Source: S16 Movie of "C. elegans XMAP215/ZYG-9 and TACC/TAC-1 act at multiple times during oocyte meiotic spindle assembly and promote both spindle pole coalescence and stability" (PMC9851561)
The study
The authors film oocytes inside whole, immobilised C. elegans worms as they build a meiotic spindle without centrosomes. They use fast-acting temperature-sensitive zyg-9 and tac-1 mutants, shifting between 15°C (permissive) and 26°C (restrictive) to learn when these microtubule regulators are needed.

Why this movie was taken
It is a control, without the temperature-sensitive mutations, for the downshift experiments. One oocyte in meiosis I is kept at 26°C, then shifted to 15°C during the multipolar stage. GFP::ASPM-1 (teal) marks spindle pole protein; mCherry::H2B (magenta) marks chromosomes. A green sphere, added by the authors, indicates the downshift. Single panel, Imaris view of spinning disk confocal stacks (20 µm deep, 1 µm steps), one stack every 10 s; 58 frames, so about 9.5 min if none were dropped. The recording runs from nuclear envelope breakdown to the onset of spindle shortening. No clock is printed. Scale bar 1 µm.

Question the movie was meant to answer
How do the pole marker and the chromosomes behave over time in a control oocyte, before and after the temperature downshift?

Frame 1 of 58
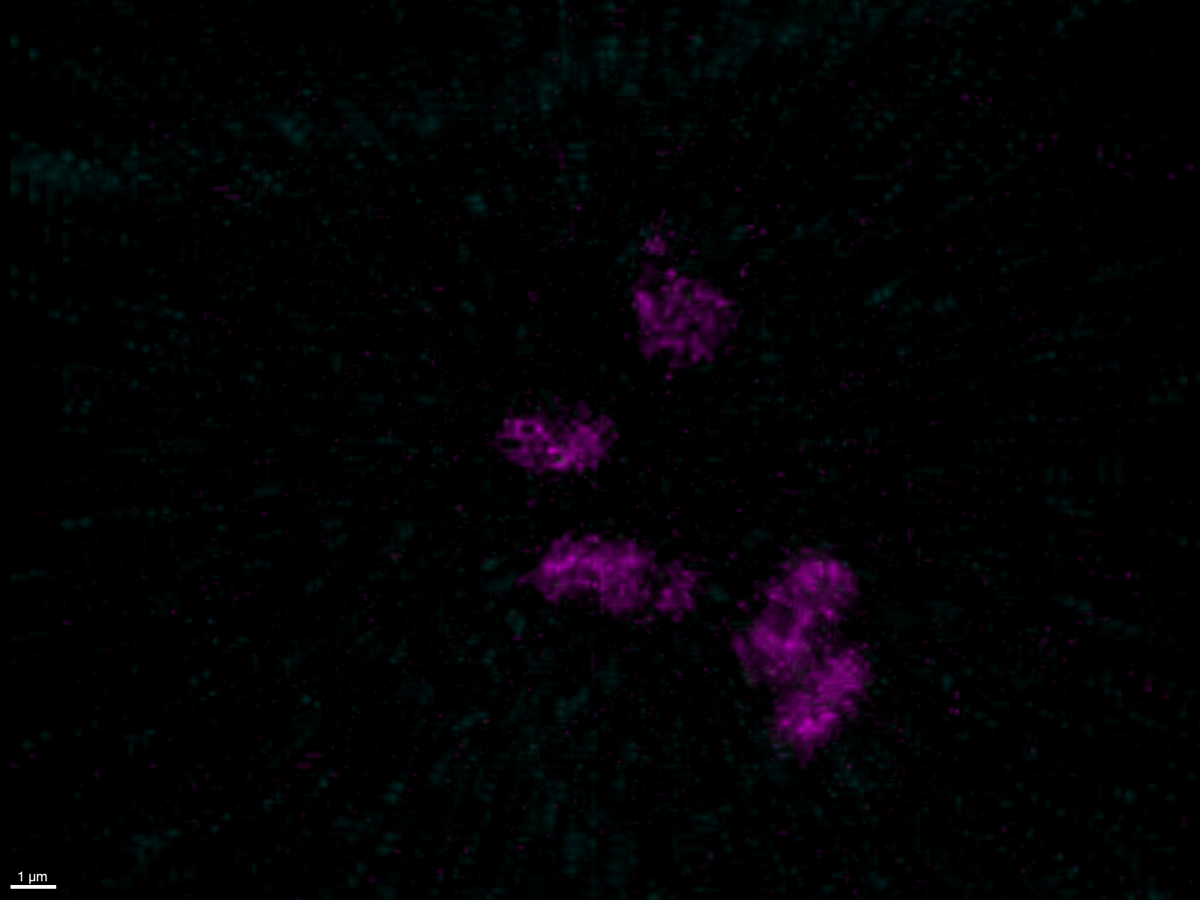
The oocyte is at the very start of meiosis I spindle assembly: its chromosomes are condensed, but it has not yet built anything recognisable as a spindle pole. H2B marks separate compact masses scattered across roughly 11 µm, about the span expected of an oocyte nucleus. A C. elegans oocyte carries six bivalents, each a pair of homologs held together by a crossover. Fewer masses are distinct here, probably because some bivalents overlap in projection, as in the large lobed cluster.

This cell has no centrosomes. In other C. elegans oocytes, microtubules first form a cage-like array inside the breaking-down nuclear envelope, then motors and crosslinkers gather their minus ends into several small poles that coalesce into two. ASPM-1 binds near minus ends, so its foci report that pole building. Here it gives only faint, scattered signal with no focus beside any bivalent, so minus ends are not yet detectably gathered. The envelope itself is unlabelled; its breakdown is inferred from the recording's start point.

ZYG-9 and TAC-1, which regulate microtubule assembly and stability, are not temperature-sensitive in this control. The coming shift from 26°C to 15°C therefore tests whether cooling alone disturbs pole coalescence or chromosome alignment.

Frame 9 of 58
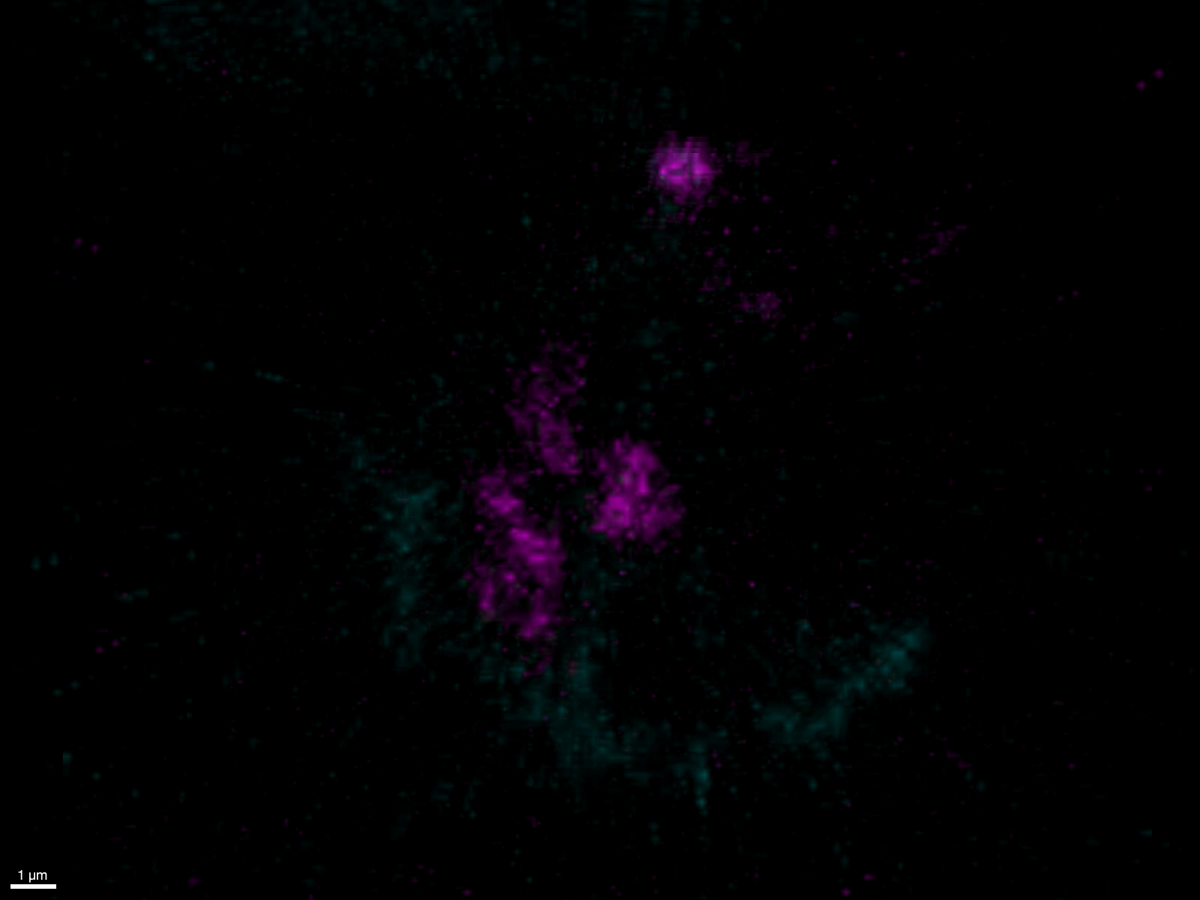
The oocyte has begun organising microtubules around its chromosomes, and still at 26°C, since the downshift marker has not appeared. ASPM-1 first gathers as a faint curved band about 50 s in, and by 80 s it forms a broken arc roughly 12 µm across, set a few micrometres outside most of the chromosomes. That placement fits the cage stage, when microtubules line the remnant of the nuclear envelope. The arc is patchy but has no compact foci. In other control oocytes GFP::ASPM-1 at first lies along the whole length of the cage bundles and only later concentrates in pole foci (PMC7328010), so the arc probably shows the bundles themselves and does not yet say where their minus ends are. Only part of the rim is detectable.

Most of the H2B masses now lie within about 7 µm, inside and toward one side of the arc. Cage microtubules may be pushing them inward, but the masses rearranged between stacks before the arc was clear, so nuclear collapse, worm movement or rotation could contribute. The bright isolated mass well outside this group comes and goes; it may be DNA from a neighbouring cell, so I would not count it as a bivalent.

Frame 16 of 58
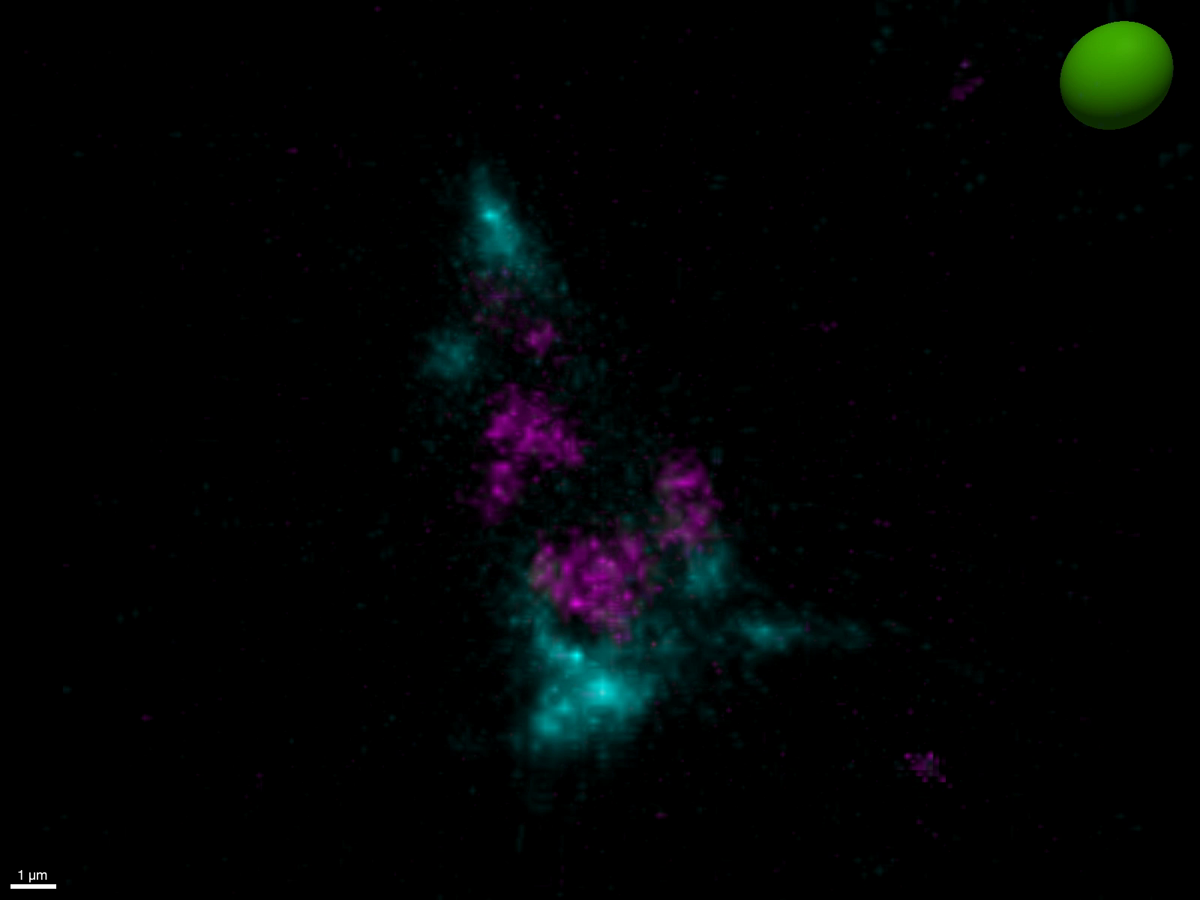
The oocyte has passed from the cage to the multipolar stage, gathering microtubule ends into several immature poles. The first pole-like structures appear before any cooling. By about 100–110 s ASPM-1 forms a tapering bundle beyond one end of the chromosome group, while two strands of the rim converge on a bright point about 13 µm away. That point does not last: 10 s later only one oblique strand remains there. Over the next 30 s the bundle shortens into a bright focus and the rest of the arc draws into a broad, uneven cluster, with smaller foci beside the bivalents. In other C. elegans oocytes kinesin-12 (KLP-18) sorts minus ends outward and dynein then helps coalesce them into poles (PMC9757581); both probably act here, but neither is labelled. Total ASPM-1 signal rises about fivefold over this interval while the bivalents brighten by only about a fifth, so the gain is not mainly a change in depth. It could be new ASPM-1 binding, concentration of faint signal, or both.

The downshift marker appears only now, so focusing began at 26°C and cooling did not trigger it. The two strongest foci lie about 10 µm apart, hinting at a future axis, but the bivalents remain strung out between them, not aligned. A small outlying H2B mass briefly touched the oblique strand's tip, so my neighbouring-cell explanation is less secure.

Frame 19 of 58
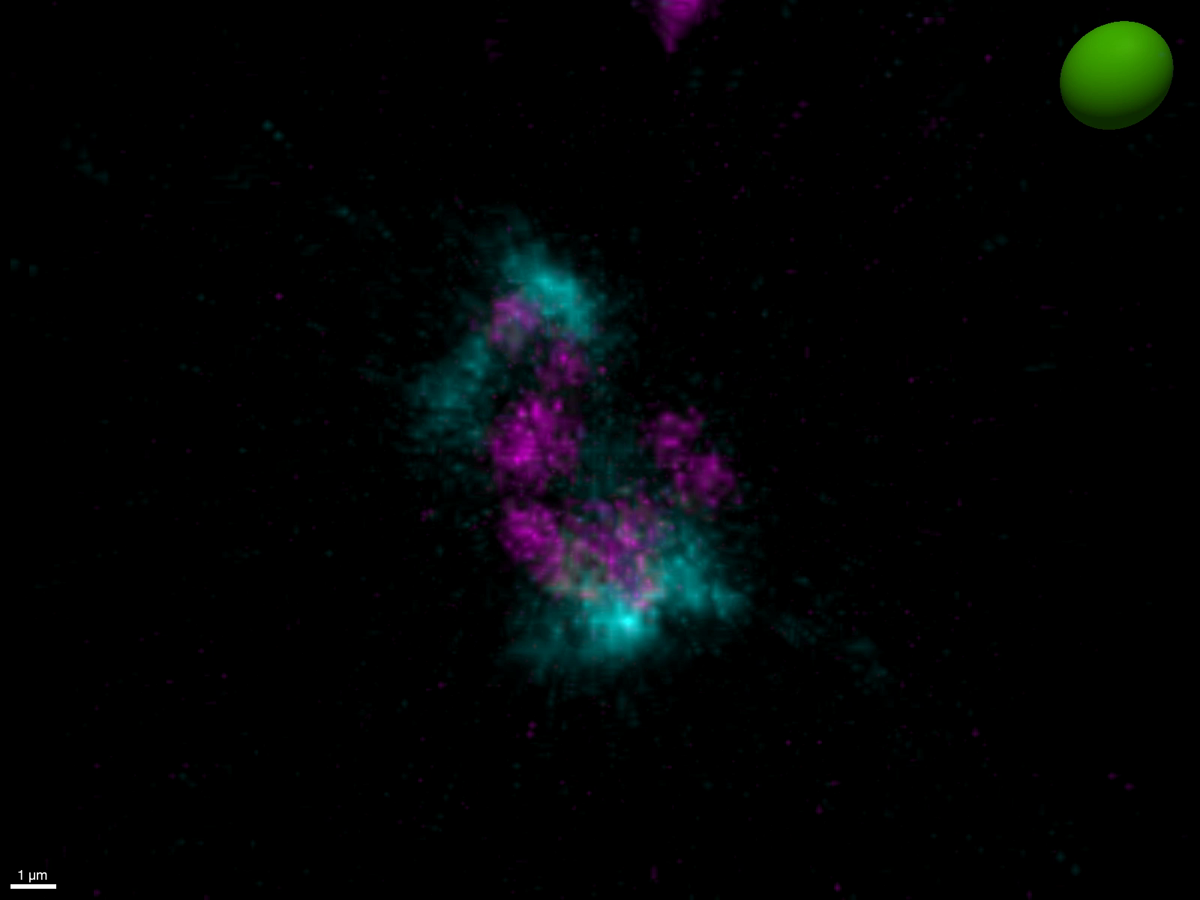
The oocyte stays multipolar through the first 30 s after the downshift marker, but its immature poles draw closer together. ASPM-1 remains gathered at both ends of the chromosome group, so cooling has not dispersed the poles. The oblique strand pulls back within 10 s into a lobe beside the lower cluster, as expected if motors and crosslinkers merge a minor pole into a larger one. A tail beyond that cluster lengthens, then disappears by the current frame, while the smaller side cluster near the opposite end persists and broadens.

The two main foci go from about 10.5 to 7.5 µm apart. Inward sliding or loss of peripheral microtubules could do this, but tilting of the spindle would also shorten the projected distance.

The bivalents now form an open horseshoe with weak ASPM-1 between them, still unaligned. At least six H2B masses or lobes are distinguishable within it, and the separate mass drifts away without following the spindle, which restores some support for DNA from a neighbouring cell.

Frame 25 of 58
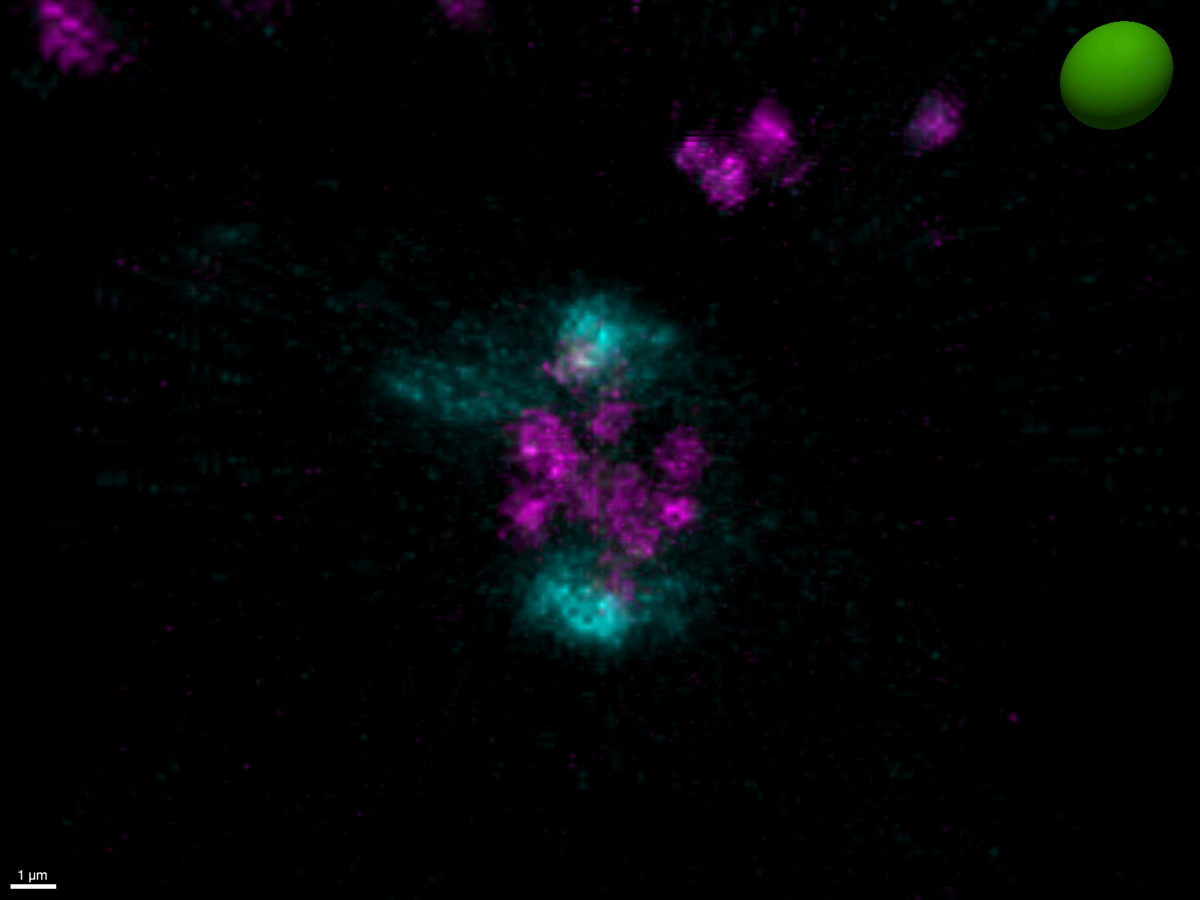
The oocyte is moving from a multipolar toward a bipolar spindle, and by about 90 s after the downshift marker two poles dominate. The two ASPM-1 lobes at the lower end flatten into one broad band, then compact into a single pole within about 40 s, consistent with minus-end motors and crosslinkers merging neighbouring poles. The main foci close to roughly 6 µm within 10 s, then stay between about 5.3 and 6.2 µm, so the earlier shortening did not continue into collapse.

The side cluster has not merged. It swings outward into a faint arm whose base joins the opposite pole, so coalescence is incomplete.

The bivalents' horseshoe fills in during the last 20 s, putting most H2B between the poles, but masses still sit at or near each pole. Microtubule forces are probably gathering them, though rotation could close the gap in projection.

Several more H2B masses now appear outside without a surrounding ASPM-1 structure, strengthening the neighbouring-cell explanation.

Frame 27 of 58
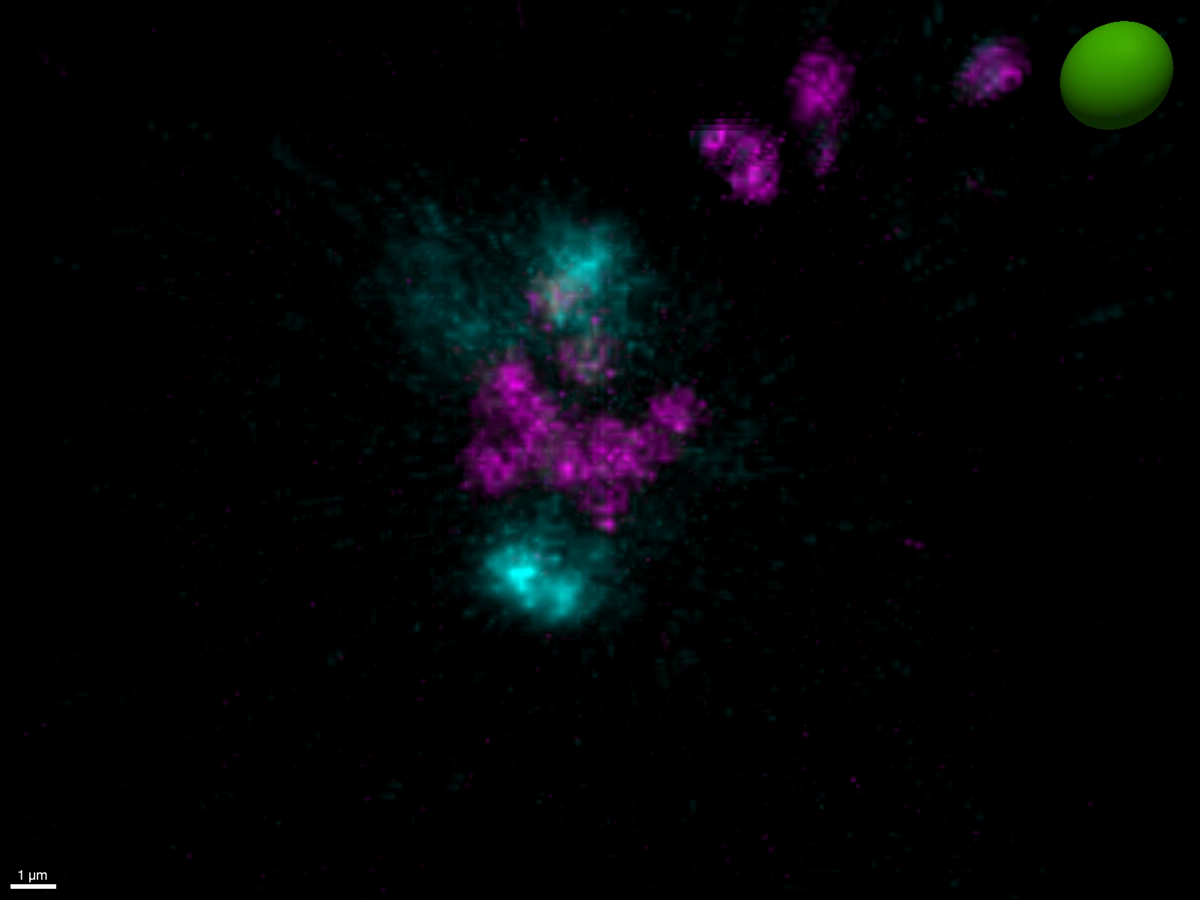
The oocyte is clearing chromosomes away from one pole as its spindle becomes more bipolar. The bivalent material that overlapped ASPM-1 at the lower pole separates from it within 20 s, leaving a gap of about 1 µm, and most H2B now forms a lopsided, V-shaped band between the poles. Balanced microtubule forces on the bivalents probably drive this early congression. At the opposite pole, one mass still overlaps ASPM-1 and another lies just inside it, so alignment is incomplete.

The main poles move from about 6.1 to 6.8 µm apart, mostly in the last 10 s. Outward sliding of microtubules could do this, but so could a changing spindle tilt, since the whole assembly also shifts and turns slightly.

The side arm broadens into a diffuse fan that swings toward the upper pole without merging. Its minus ends may be being drawn in there. The lower pole brightens, then shows two unequal lobes, so its compaction is not yet settled. Cooling has still not dispersed either pole.

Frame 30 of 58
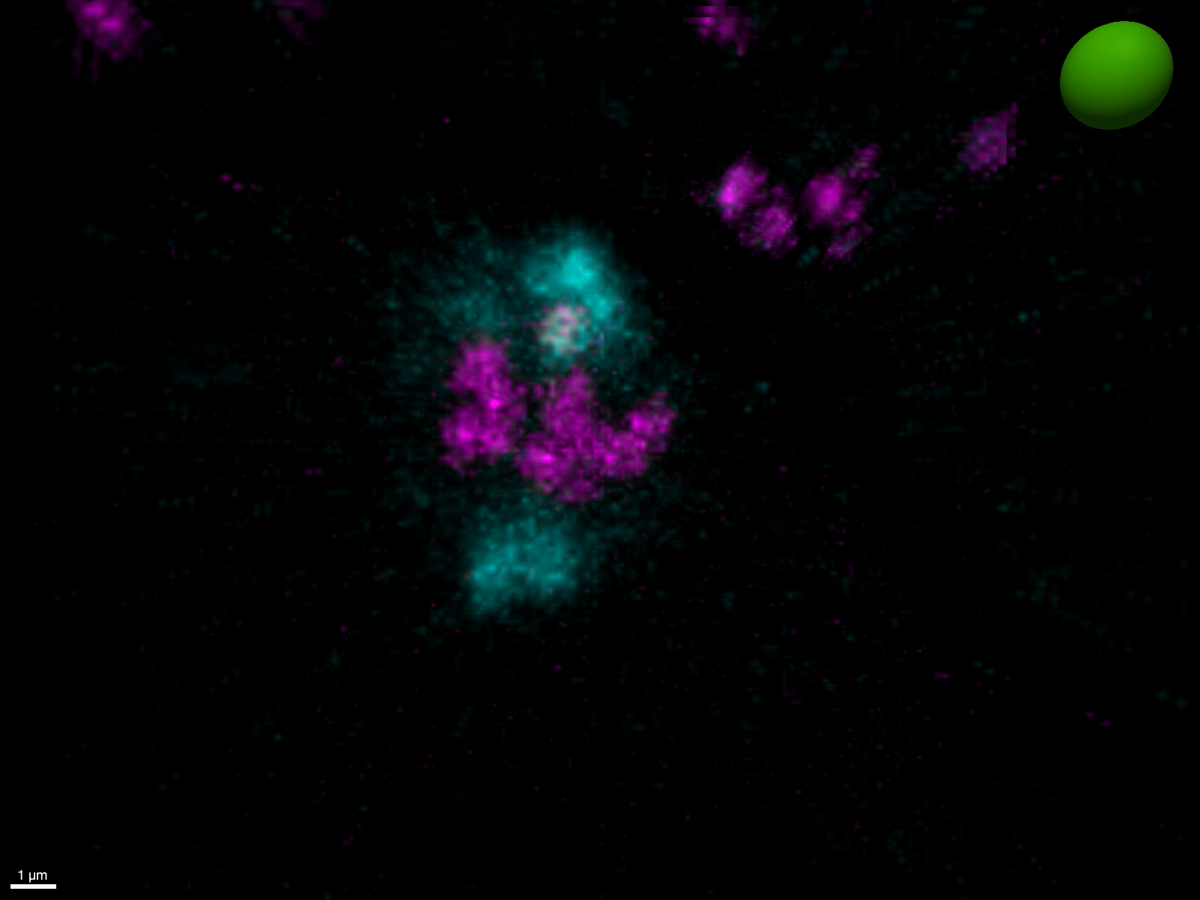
The oocyte brings more of its bivalents to the middle of the spindle and draws in its extra pole, about 140 s after the downshift marker. The inner of the two masses near the upper pole joins the main H2B group within 10–20 s, and the tip pointing toward the lower pole pulls back in the last 10 s. Balanced forces from microtubules and motors probably drive this. One bivalent-sized mass still overlaps ASPM-1 at the upper pole, and a gap now splits the main group in two, so there is no tight plate yet.

The side fan shrinks and dims into a shoulder on the upper pole, consistent with its minus ends being absorbed there, though some may simply have disassembled.

The lower pole loses its bright lobes and becomes more diffuse. Bleaching alone is unlikely because the upper pole stays bright; looser focusing or a change in depth could explain it. Pole separation peaks near 7.6 µm, then returns to about 6.5 µm, so the earlier lengthening was not sustained elongation.

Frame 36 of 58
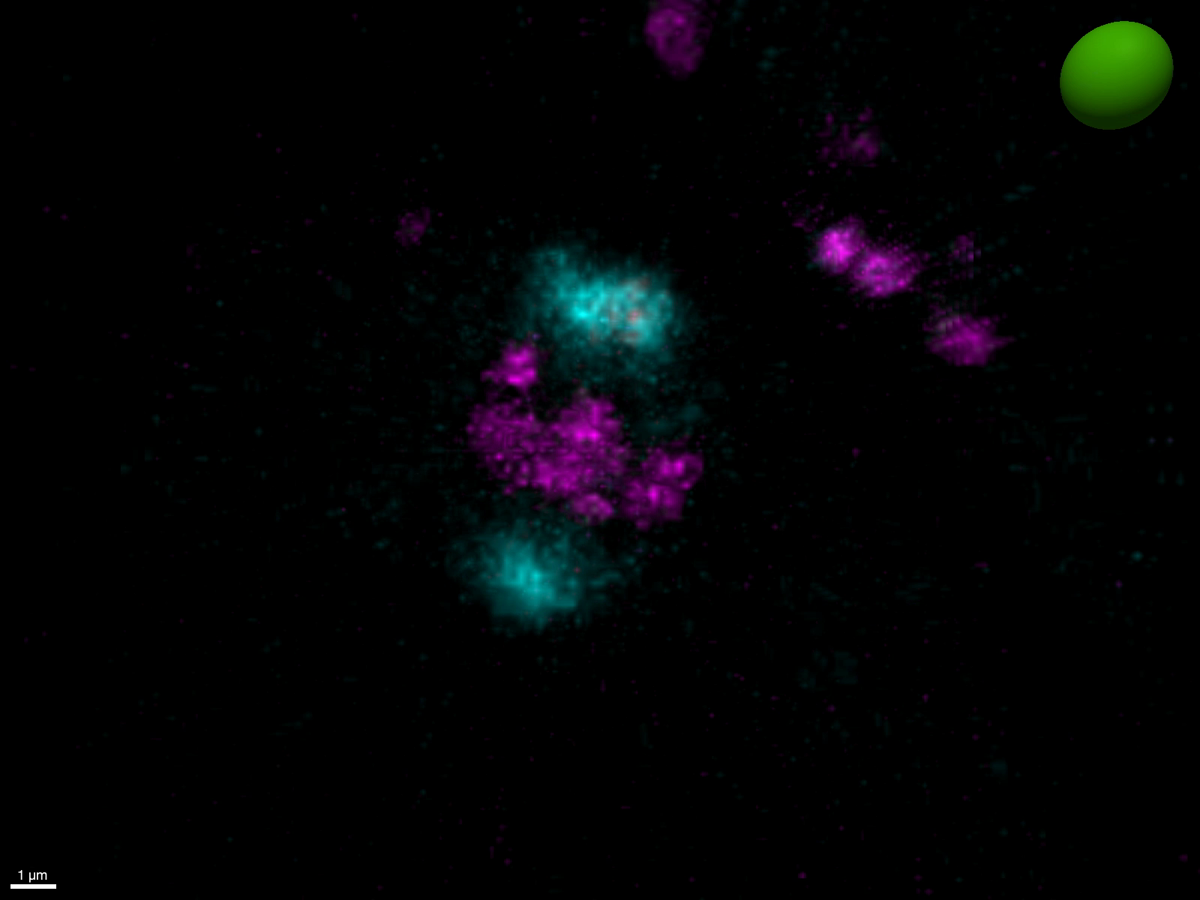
The oocyte now has an essentially bipolar spindle and is recovering the last polar bivalents, about 200 s after the downshift marker. The mass that overlapped ASPM-1 at the upper pole moves off it over 20–30 s and joins the main group by about 40 s, so microtubule attachment near a pole did not trap it. Chromosome-associated motors and balanced lateral microtubule forces probably carry it inward. Meanwhile the gap in the main group closes, but another mass separates on the upper-pole side and stays just outside the band, so congression remains incomplete.

The fan's remaining shoulder disappears within 20–30 s, leaving a rounded upper pole, as expected if its minus ends were absorbed. That pole broadens again only in the last 10 s; the faint H2B within it may be overlap in depth.

The lower pole regains a compact focus, so its earlier diffuseness was temporary. The poles fluctuate between about 5.7 and 6.8 µm apart without a trend, showing no sustained elongation or collapse after cooling.

